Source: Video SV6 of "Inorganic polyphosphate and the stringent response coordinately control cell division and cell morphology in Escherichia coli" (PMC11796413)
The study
The authors examine Escherichia coli (MG1655 background) mutants unable to make inorganic polyphosphate (no ppk), impaired in or lacking synthesis of the alarmone (p)ppGpp (no relA, or no relA and spoT), or both, and compare their growth, shape and division with wild type.

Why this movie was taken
It is part of the live imaging of a ppk relA double mutant (strain MJG2403), which makes no polyphosphate and has only SpoT left to make (p)ppGpp. The cells carry an IPTG-induced FtsZ-GFP reporter (green); FtsZ is the protein that assembles into the Z-ring at division sites. Cells from early exponential phase were placed on an LB agarose pad with 1 mM IPTG at 37°C. Single panel: transmitted light (grey) merged with GFP (green). The printed clock runs from 00:00 to 03:00, read as hours:minutes; 37 frames, so about 5 min apart if evenly spaced. Scale bar 5 µm.

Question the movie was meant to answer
How do cells of this mutant grow and divide over time, what shapes do they have, and where is FtsZ-GFP seen in them?

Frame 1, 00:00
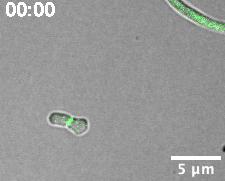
An E. coli cell divides by polymerising FtsZ, a tubulin-like GTPase, into a Z-ring at midcell. The ring recruits the enzymes that build septal wall, while the Min system and nucleoid occlusion keep it away from the poles and the chromosome, and MreB-guided synthesis along the sidewall maintains a rod of constant width. This mutant makes no polyphosphate and relies on SpoT alone for (p)ppGpp, an alarmone that in other work tunes growth rate and cell size to nutrients. The movie asks whether growth, shape and Z-ring placement stay coordinated on rich medium without them.

The small cell, about 4 µm long, is already dividing: FtsZ-GFP is concentrated in one band exactly where the envelope pinches in, with little signal elsewhere. Its shape is abnormal, though. One half is a normal rod, while the other flares into a broad, angular end set at a slant, so width control has probably failed locally, or an earlier division was misplaced.

The neighbour, only partly in view, is a long curved filament with no constriction. It contains abundant FtsZ-GFP, but spread along its length with no clear ring, so in that stretch FtsZ is present without visibly assembling. Differing reporter levels between cells could contribute.

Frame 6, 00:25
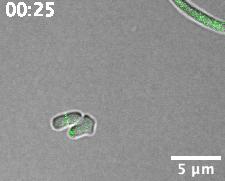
The cell completes division, and both daughters reuse the released FtsZ with different outcomes. The septal band weakens by 00:05. By 00:10 the daughters have separated and pivoted against each other, and FtsZ-GFP is dispersed through both, as expected when a closing ring depolymerises into a cytoplasmic pool.

The rod-shaped daughter rebuilds a band near midcell by 00:15 and keeps it while lengthening from roughly 2.4 to 2.9 µm. It is growing, and its division-site positioning works, although no constriction shows yet. Its angular sister also enlarges, but its FtsZ collects in one lobe and tightens into a bright patch at the tip. Min oscillation would normally clear FtsZ from a pole, so the distorted geometry may be disrupting that pattern; an FtsZ-GFP aggregate or excess FtsZ from induction could also explain it. Pivoting obscures whether this tip is the new pole.

The visible filament still lacks a clear ring or constriction.

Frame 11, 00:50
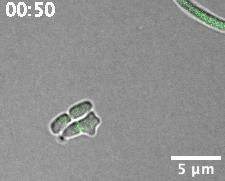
The rod-shaped daughter completes a normal division. Its midcell FtsZ band coincides with a constriction by 00:35, condenses at the closing septum through 00:45, and disperses by 00:50, leaving two similar rods about 2 µm long. Birth to division took roughly 40 minutes, so this branch of the lineage still couples ring assembly to septation.

The angular sister first loses its polar FtsZ patch. As the patch fades between 00:30 and 00:35, a tiny dark body appears at that tip and stays there. This was probably a polar Z-ring pinching off a minicell, though the body could be extruded material. The dispersal argues against the stable aggregate I suggested earlier. FtsZ then gathers near the middle by 00:45 and forms a band across the cell by 00:50, so division-site selection can recover. The cell lengthens to about 4 µm, but its broad end becomes more lobed, so sidewall growth remains misdirected.

The visible filament still shows no ring.

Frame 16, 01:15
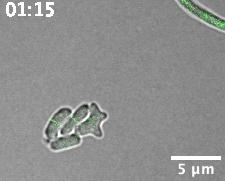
The angular cell completes its midcell division and leaves nearly all of its deformity in one daughter. Its FtsZ band intensifies as the envelope pinches in at 00:55, shrinks to a small remnant by 01:00, and is gone at about 01:05 as the daughters separate. One daughter is an ordinary rod that grows to about 3 µm; the other is star-shaped. Its arms lengthen slightly while FtsZ-GFP stays diffuse, with no stable ring. Polar wall in E. coli is known to be largely inert, so the tips of the lobes may persist like extra poles while new wall is inserted behind and between them. Rod-making machinery is therefore not lost throughout this lineage; the defect is probably inherited with the misshapen wall.

The two older rods elongate from a little over 2 µm at birth to nearly 4 µm. One gathers FtsZ near midcell from 00:55 and has a band by 01:05; its sister shows a clear band only at 01:15, so their cycles are slightly out of step.

The tiny dark body does not grow, and the visible filament remains ringless.

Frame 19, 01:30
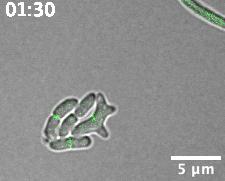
The rod branch completes another round of division on nearly the same schedule as the last. In the rod beside the star, FtsZ-GFP tightens at midcell by 01:25 and has dispersed by 01:30, when its two rod-shaped daughters are separate, about 40 minutes after their mother's birth. Its sister is close behind: its band has condensed into a bright spot at a deep constriction. The star's rod-shaped sister assembles a midcell band by 01:20 that strengthens as the cell reaches about 4 µm without clearly constricting. This supports the idea that the shape defect stays with the malformed wall.

The star also grows, mainly by extending its body into a long, tapering limb, while its arms persist and lengthen slightly. Its FtsZ now gathers at the concave flank where the limb meets the arms, but no band spans the cell. This may be a partial ring that cannot yet encircle the broad junction, or the start of one.

The dark body does not grow, consistent with a minicell or debris, and the visible filament stays ringless.

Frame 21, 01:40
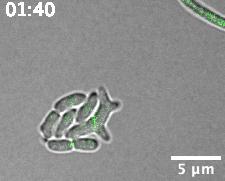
The rod branch finishes its round of division and starts the next. The outer pair loses its septal FtsZ-GFP by 01:35 as the daughters part, so this branch now has four rods. By 01:40 three of them show a faint, broad haze of FtsZ near midcell, probably early filaments not yet condensed into a ring; the fourth remains diffuse.

The star's rod-shaped sister, born around 01:05, moves from a band on a barely indented envelope at 01:35 to a deep midcell cleft with FtsZ at the septum at 01:40. Its timing therefore resembles that of the rod branch.

In the star, FtsZ spreads loosely through the junction at 01:35, then concentrates again at 01:40 as a streak running from the concave flank toward the base of the lower arm. This favours a ring being assembled across the limb–body junction, although the far side is faint and nothing constricts. Its wide, uneven circumference may slow ring closure.

The visible filament remains ringless.

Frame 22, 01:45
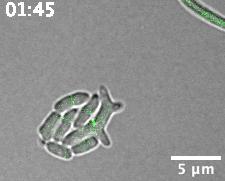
The star's rod-shaped sister finishes dividing about 40 minutes after its own birth, matching the rod branch. Its daughters have separated at the cleft and pivoted into a shallow V. The bright septal FtsZ-GFP has gone, leaving some signal near one daughter's new pole, probably ring remnants not yet dispersed, and a diffuse pool in the other. This daughter of the malformed cell therefore kept a normal cycle.

In the rod branch, the midcell haze sharpens into a narrower band in the outermost rod and in the rod beside the star, supporting the view that it was early ring assembly. The other two rods remain without a distinct band.

The star's FtsZ contracts into a compact bright patch at the concave flank, and the streak toward the lower arm fades. This weakens my case for a ring closing across the junction: filaments may be held at the inward-curved wall without encircling the cell. Nothing constricts there, and the visible filament stays ringless.

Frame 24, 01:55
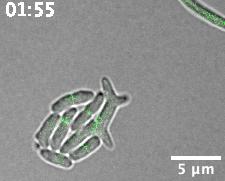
The young rods are rebuilding Z-rings while they elongate. The outermost rod and the rod beside the star, now roughly 4.5 µm long, hold narrow midcell FtsZ-GFP bands with no deep constriction, so ring assembly again precedes septation. The rod between them and the branch's still-diffuse fourth cell gathers FtsZ by 01:50, but about a third of the way from one end. If this band persists, division would be asymmetric, although Min patterning or nucleoid exclusion may yet reposition it.

The malformed cell's newest rod-shaped granddaughters recycle FtsZ quickly. One concentrates it near midcell within 5–10 minutes of separation; in the other, the new-pole signal weakens and shifts inward, consistent with dispersing ring remnants.

The star's compact patch loosens and spreads back across the junction toward the lower arm. Such repeated condensation and spreading suggests dynamic filaments that have not yet settled into a closed ring. The limb and arms lengthen slightly without constriction. The filament remains ringless.

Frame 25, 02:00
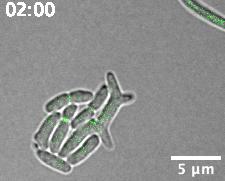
Three rods of the rod branch move from Z-ring assembly into septation together, and one is dividing in the wrong place. In the outermost rod and the rod beside the star, the envelope now pinches at the midcell FtsZ-GFP bands seen at 01:55, roughly 25–30 minutes after their birth. In the rod between the outermost rod and the star, the off-centre FtsZ was not repositioned. It has tightened into the brightest band in the group at a deep constriction, marking off compartments of about 1.5 and 3 µm. The division machinery is therefore active there, but its placement failed, even in a cell of normal width. Weak Min patterning, uneven nucleoid position or excess induced FtsZ could explain this; neither Min nor DNA is labelled.

The branch's fourth cell remains without a ring, and the newest granddaughters elongate without constricting.

The star's FtsZ again concentrates at the concave flank, with only a weak haze across the junction and no constriction, consistent with repeated failure to close a ring.

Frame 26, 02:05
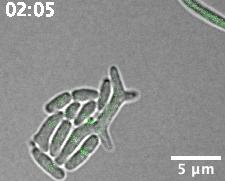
Three rods finish dividing within this five-minute interval, about 30–35 minutes after birth. Their septal FtsZ-GFP bands have dispersed and their daughters are separated by clear gaps. The outermost rod and the rod beside the star yield similar-sized daughters, but the off-centre septum leaves one just under 2 µm long and another of nearly 4 µm. The misplaced ring was therefore fully functional; the error lay in positioning. Whether the short daughter received a chromosome cannot be seen.

The branch's fourth cell still lacks a ring, and its slanted, broad end now looks angular. My description of this branch as uniformly rod-shaped was too simple, although crowding may contribute.

In the star, FtsZ condenses into a bright patch beneath a tiny dark bump at the concave flank, while the junction haze fades. A small ring may be pinching off a bud there, as suspected for the earlier dark body; a local wall bulge is also possible. In one rod-shaped granddaughter, the midcell FtsZ strengthens without constriction.

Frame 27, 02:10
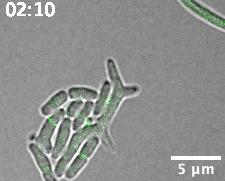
The branch's fourth cell finally assembles a Z-ring, but off-centre. Its diffuse FtsZ-GFP has condensed into a bright band across the narrower part, about a third of the way from that end and away from the flared one. Division here would again be unequal, so misplacement is not confined to one cell. FtsZ may close more easily around the narrower circumference, or Min patterning may be skewed by the asymmetric shape.

In the star, the bump at the concave flank has rounded into a distinct bud with FtsZ concentrated at its base. This strengthens the case for a small ring pinching off a minicell-like body, although the bud remains close to the flank and separation is not clear. Other FtsZ gathers loosely along the body beside the neighbouring rod, without a ring. The lower arm looks paler and thinner, perhaps because it is tilting out of focus.

One rod-shaped granddaughter now pinches at its midcell band, 25 minutes after birth. The newborn rods hold mostly diffuse FtsZ, and the filament remains ringless.

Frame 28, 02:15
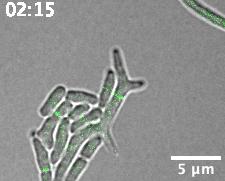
The star finally assembles FtsZ across its body. The loose FtsZ-GFP beside the neighbouring rod has condensed within five minutes into a bright band spanning most or all of the body just below its two upper arms. The limb here is nearly parallel-sided, so filaments can probably encircle it more easily than the wide junction. This corrects my suggestion that the star cannot settle on a ring, though the envelope is not yet pinched and the band may not last. Division here would separate the two-armed end.

At the concave flank, the FtsZ patch has dispersed and the bud is no longer distinct. It may have pinched off, flattened or been hidden as neighbouring rods shifted, so minicell release remains unproven.

The fourth cell's off-centre band shrinks to a bright spot at a deep constriction, so this misplaced ring is also active. The pinching granddaughter has separated into two rods, about 30 minutes after birth, while a rod at the colony edge sharpens its FtsZ into a band. The filament remains ringless.

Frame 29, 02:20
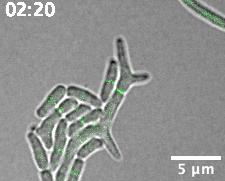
The star consolidates its new division site. The broad FtsZ-GFP band below the two upper arms has tightened into a thin line reaching both sides of the body, as expected when scattered filaments condense into a Z-ring. Its persistence strengthens the case for an encircling ring, probably helped by the regular width here. The envelope is not yet clearly pinched, so septation remains unproven.

The rod lying alongside converts its haze into a narrow midcell band at about 4 µm, while the rod against the star's junction gathers FtsZ near its middle. The colony-edge rod that held a sharp band at 02:15 now shows a gap there, with the band gone, so constriction was probably already well advanced.

In the fourth cell, septal FtsZ fades at the cleft, consistent with ring disassembly near the end of septation; the flared compartment keeps the deformity. The star's lower arm looks thick and dark again, so its earlier thinning was probably focus. The filament remains ringless.

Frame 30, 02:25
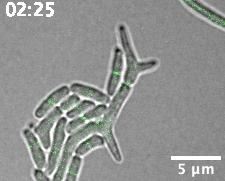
The star is dividing at its new site, which shows that a grossly misshapen cell can still carry a ring through to septation. The thin FtsZ-GFP line below the two upper arms has become weak and patchy, and a dark-edged, pole-like boundary now crosses the body there, with the envelope notched and the two parts slightly kinked. This is expected as a ring disassembles late in septation, only about 10 minutes after it appeared, although full separation is not yet clear. The division splits the deformity: a two-armed cell on one side, the limb, junction and lower arm on the other. FtsZ still gathers at the junction's concave flank without closing a ring.

The fourth cell has now separated into a short rod and a longer flared cell, confirming that its off-centre septum was functional. The rod against the junction condenses its FtsZ into a bright spot at a constriction, while the rod beside the star strengthens its midcell band without deep pinching. The filament remains ringless.

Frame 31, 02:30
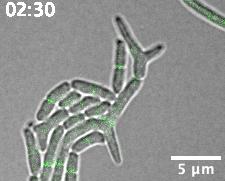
The star completes its division and passes branched shapes to both products. The septal FtsZ-GFP line is gone and a clear gap now separates a Y-shaped, two-armed cell from the rest, about 15 minutes after the band first appeared. The Y-shaped daughter has only diffuse FtsZ, as expected when a ring disassembles.

The remaining part now assembles FtsZ at two places. A narrow band appears across its long, curved limb, where the width is regular. At the junction, the flank patch extends as a broad haze to the opposite wall. This reopens the possibility of a ring forming there, though nothing is pinched and earlier spread signal retracted.

The rod against the junction has separated into two cells with dispersed FtsZ. The outermost rod moves from a loose FtsZ patch to a bright, constricted site, while the rod beside the star holds its midcell band. Two rods flanking the curved limb also sharpen bands, so ring assembly remains active across the colony. The filament remains ringless.

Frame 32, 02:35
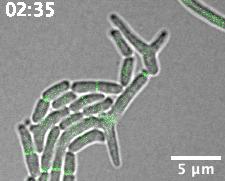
The rod beside the star completes septation: the midcell FtsZ-GFP band still present at 02:30 has dispersed, and two similar-sized daughters now meet at a clear gap and kink, about 15 minutes after the narrow band appeared.

The separated Y-shaped cell pivots away with diffuse FtsZ, but the limb it left now concentrates FtsZ in a bright patch at its new pole. This may be regrouped septal remnant, since a trace was already there at 02:30, or a polar ring that could pinch off a minicell. Min exclusion would normally clear this pole, so its persistence matters. The band farther along the curved limb holds without clear pinching, and the junction haze neither narrows nor constricts.

Elsewhere, a rod about 5 µm long condenses its midcell haze into a thin ring, and the colony-edge rod next to the flared cell gains a band. The outermost rod's septal signal weakens at a deepening cleft, consistent with late septation. The filament remains ringless.

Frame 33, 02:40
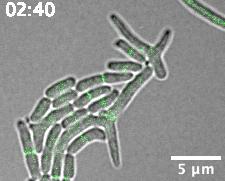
The limb's new pole probably pinches off a minicell. Its bright FtsZ-GFP patch has gone, and a tiny dark body now sits just beyond the smooth tip, in the gap beside the Y-shaped cell. The first suspected minicell followed the same sequence of polar patch, dispersal and dark body. This favours a small polar ring over a passive septal remnant, though extruded material or leftover envelope from the recent division remains possible. Repeated activity at poles would fit weak Min exclusion or excess induced FtsZ.

Two rods complete division. In the outermost rod, septal FtsZ has dispersed and the daughters have slid apart; in the long rod beside the flared cell, the band has gone and a pole now closes a product of about 4.7 µm, long for a newborn here. The newborn rods beside the limb swing round to lie nearly parallel, and each already gathers loose FtsZ near its middle, about five minutes after separation. The roughly 5 µm rod keeps its thin ring and begins to indent there, while a neighbour condenses its haze into a short band.

FtsZ at the star's junction remains concentrated without constriction, and the filament stays ringless.

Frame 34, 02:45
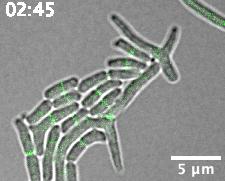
The colony's rods keep cycling from ring to septum. The roughly 5 µm rod completes division: its thin FtsZ-GFP ring has gone and a clear gap separates two similar-sized daughters, about 10 minutes after that ring condensed and 40 minutes after the rod's birth. The colony-edge rod next to the flared cell follows, its band now a bright spot in a deep cleft. The upper outer rod condenses loose FtsZ into a narrow midcell band, and one of the paired rods near the Y-shaped cell begins to do the same. The long rod beside the flared cell, separated only five minutes ago, already shows a faint band.

Misshapen cells still gather FtsZ where their arms meet. In the star, the junction haze tightens into a compact patch at the base of the upper limb, where the limb itself now looks pale and poorly resolved. This could be a ring closing across the limb's base or filaments gathered at the concave flank; no pinch is clear. The flared cell holds a loose patch at its branch, and the Y-shaped cell has a weaker one. FtsZ may favour inward-curved wall, though branch points also contain more cytoplasm.

The suspected minicell neither grows nor regains signal. The curved limb's band has been pushed out of view, so its fate is unknown. The filament remains ringless.

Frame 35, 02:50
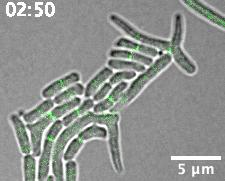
The star probably divides at its junction. The compact FtsZ-GFP patch has dispersed, leaving weaker signal on either side, and a bright gap-like boundary now separates the base of the upper limb from a squared-off remainder carrying the curved limb and lower arm. If so, the patch was at least partly septal and closed across the limb's base rather than the wide junction; the pale, poorly resolved base leaves this uncertain.

The flared cell's loose branch patch also tightens into a bright band at a narrowed neck, where its rod-like arm meets the malformed part. Septation there would shed a rod and leave the deformity behind. The Y-shaped cell condenses FtsZ at its branch and gathers a second patch along its longest arm.

Among the rods, the colony-edge cell and one inner rod separate, while the bent rod pinches and kinks at its weakening band. The paired rods sharpen narrow midcell bands. The long rod beside the flared cell gains a bright band only about 2 µm from its visible end in a cell of at least 6 µm, so division there would be unequal again; in a cell this long the site may lie between separated nucleoids. The filament remains ringless.

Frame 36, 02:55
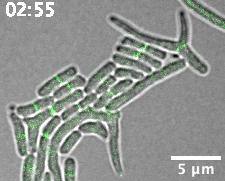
The star has divided at its junction. A rounded, dark-edged pole now closes the base of the upper limb, with a clear gap beside the squared-off remainder. This confirms that at least part of the junction FtsZ-GFP was septal. The limb leaves as a nearly regular rod of about 9 µm, while the corner and lower arm stay with the other part, so the deformity again follows the inherited wall.

The flared cell keeps its bright band at the narrowed neck without separating. The Y-shaped cell retains FtsZ at its branch, but the patch along its longest arm has dispersed, so that site was not stably established.

The bent rod separates as its septal signal disappears; one daughter remains crescent-shaped. The long rod now pinches at its off-centre band, and the rod above the flared cell condenses diffuse FtsZ into a band within five minutes. One paired rod begins to constrict. The suspected minicells show no clear growth, and the filament remains ringless.

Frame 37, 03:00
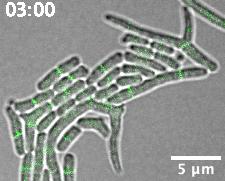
The star's released limb, a cell of about 10 µm, now starts two division sites together. FtsZ-GFP that was diffuse at 02:55 forms bands near the two quarter positions, with none at midcell and no pinching. This pattern is known from elongated E. coli, where rings form between separated nucleoids, so positioning probably works again once this part has regular width; DNA is unlabelled.

The flared cell sheds its rod-like arm at the neck and keeps the branch, where FtsZ regathers. The freed rod already collects FtsZ near its middle. Both paired rods and an inner rod also separate. The long rod divides at its off-centre site, only about 20 minutes after its previous division, into a rod of about 2 µm and one of at least 4.5 µm. The colony-edge rod and the rod above the flared cell hold tight, bright bands.

The star remnant collects FtsZ in patches near its corner, and the Y-shaped cell at its branch and in one arm, all without constriction. Thus growth and septation remain vigorous at the end, while deformity stays with inherited malformed wall. The visible filament never assembled a clear ring.

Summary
E. coli divides when FtsZ polymerises into a Z-ring that directs septal wall synthesis, then disassembles for reuse. The founder was already dividing through an FtsZ-GFP band at 00:00, and its daughters had separated by 00:10. One founded a mostly rod-shaped branch, dividing first after about 40 minutes (00:50, 01:30), later after anything from about 25 to 50. Colony area doubled roughly every 35 minutes between 00:50 and 01:55. Placement was imperfect: off-centre septa were completed by 02:05, 02:25 and 03:00.

The angular sister released a normal rod by 01:05 and kept the deformity as a star-shaped cell. The star grew for more than an hour, gathering FtsZ at its junction from about 01:25. A ring then formed across its parallel-sided body at 02:15 and separated a Y-shaped cell by 02:30. The junction divided by 02:55, releasing a nearly regular limb that had two FtsZ bands at 03:00. Ring assembly and septation therefore still work in this mutant lineage, while shape and placement sometimes fail and deformity passes on with inherited wall. The partly visible filament stayed ringless.

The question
Partly answered. In this lineage, growth and division continue vigorously, producing rods, flared and crescent-shaped cells, a star and a Y-shaped cell. FtsZ-GFP is diffuse after division, forms midcell bands in most rods (01:40, 02:35) and sits at the septum during constriction (00:00). It also appears off-centre (02:10, 02:50), at poles (00:25, 02:35), at branches (01:40, 03:00) and at two sites in the long limb (03:00). The filament shows abundant FtsZ-GFP without a clear ring throughout.

One founder and part of one filament cannot give frequencies. In the paper's companion movie of wild type with the same reporter on LB (Video SV4), the visible cells stay regular rods with single, roughly midcell bands to 03:00, so the reporter alone does not readily produce such shapes. Induction levels were not compared and no uninduced mutant is shown, so excess FtsZ-GFP may still add to the mutations' effect.

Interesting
1. Branches elongate. The Y-shaped cell's longest arm grew from roughly 3 µm (02:10) to 5 (02:35) and 8 (03:00), staying narrow, in line with the colony's overall growth. Arms are therefore not simply inert poles: their sidewalls probably grow while their tips stay inert. I am confident of the growth, not its site; fluorescent D-amino acid pulses with labelled MreB would map it.

2. Polar FtsZ patches twice disappeared as tiny, non-growing dark bodies appeared (00:30–00:35, 02:40). These may be minicells, from weak Min exclusion or excess FtsZ; moderate confidence. Membrane and DNA dyes, labelled MinD and lower induction would test this.

3. The filament was brighter in FtsZ-GFP than the dividing cells, yet built no clear ring for three hours while its signal roughly halved, by bleaching or dilution. Excess reporter could block division: in the companion movie of this strain (Video SV5), one cell that accumulates very bright FtsZ-GFP also grows without dividing while its neighbours divide. Low (p)ppGpp may contribute, since cells lacking it entirely often filament [PMC10746185]; an SOS-type inhibitor or disturbed nucleoids remain possible. Low confidence, since most of the filament lies outside view. Whole-cell imaging with DNA dye, an SOS reporter and graded induction would separate these.

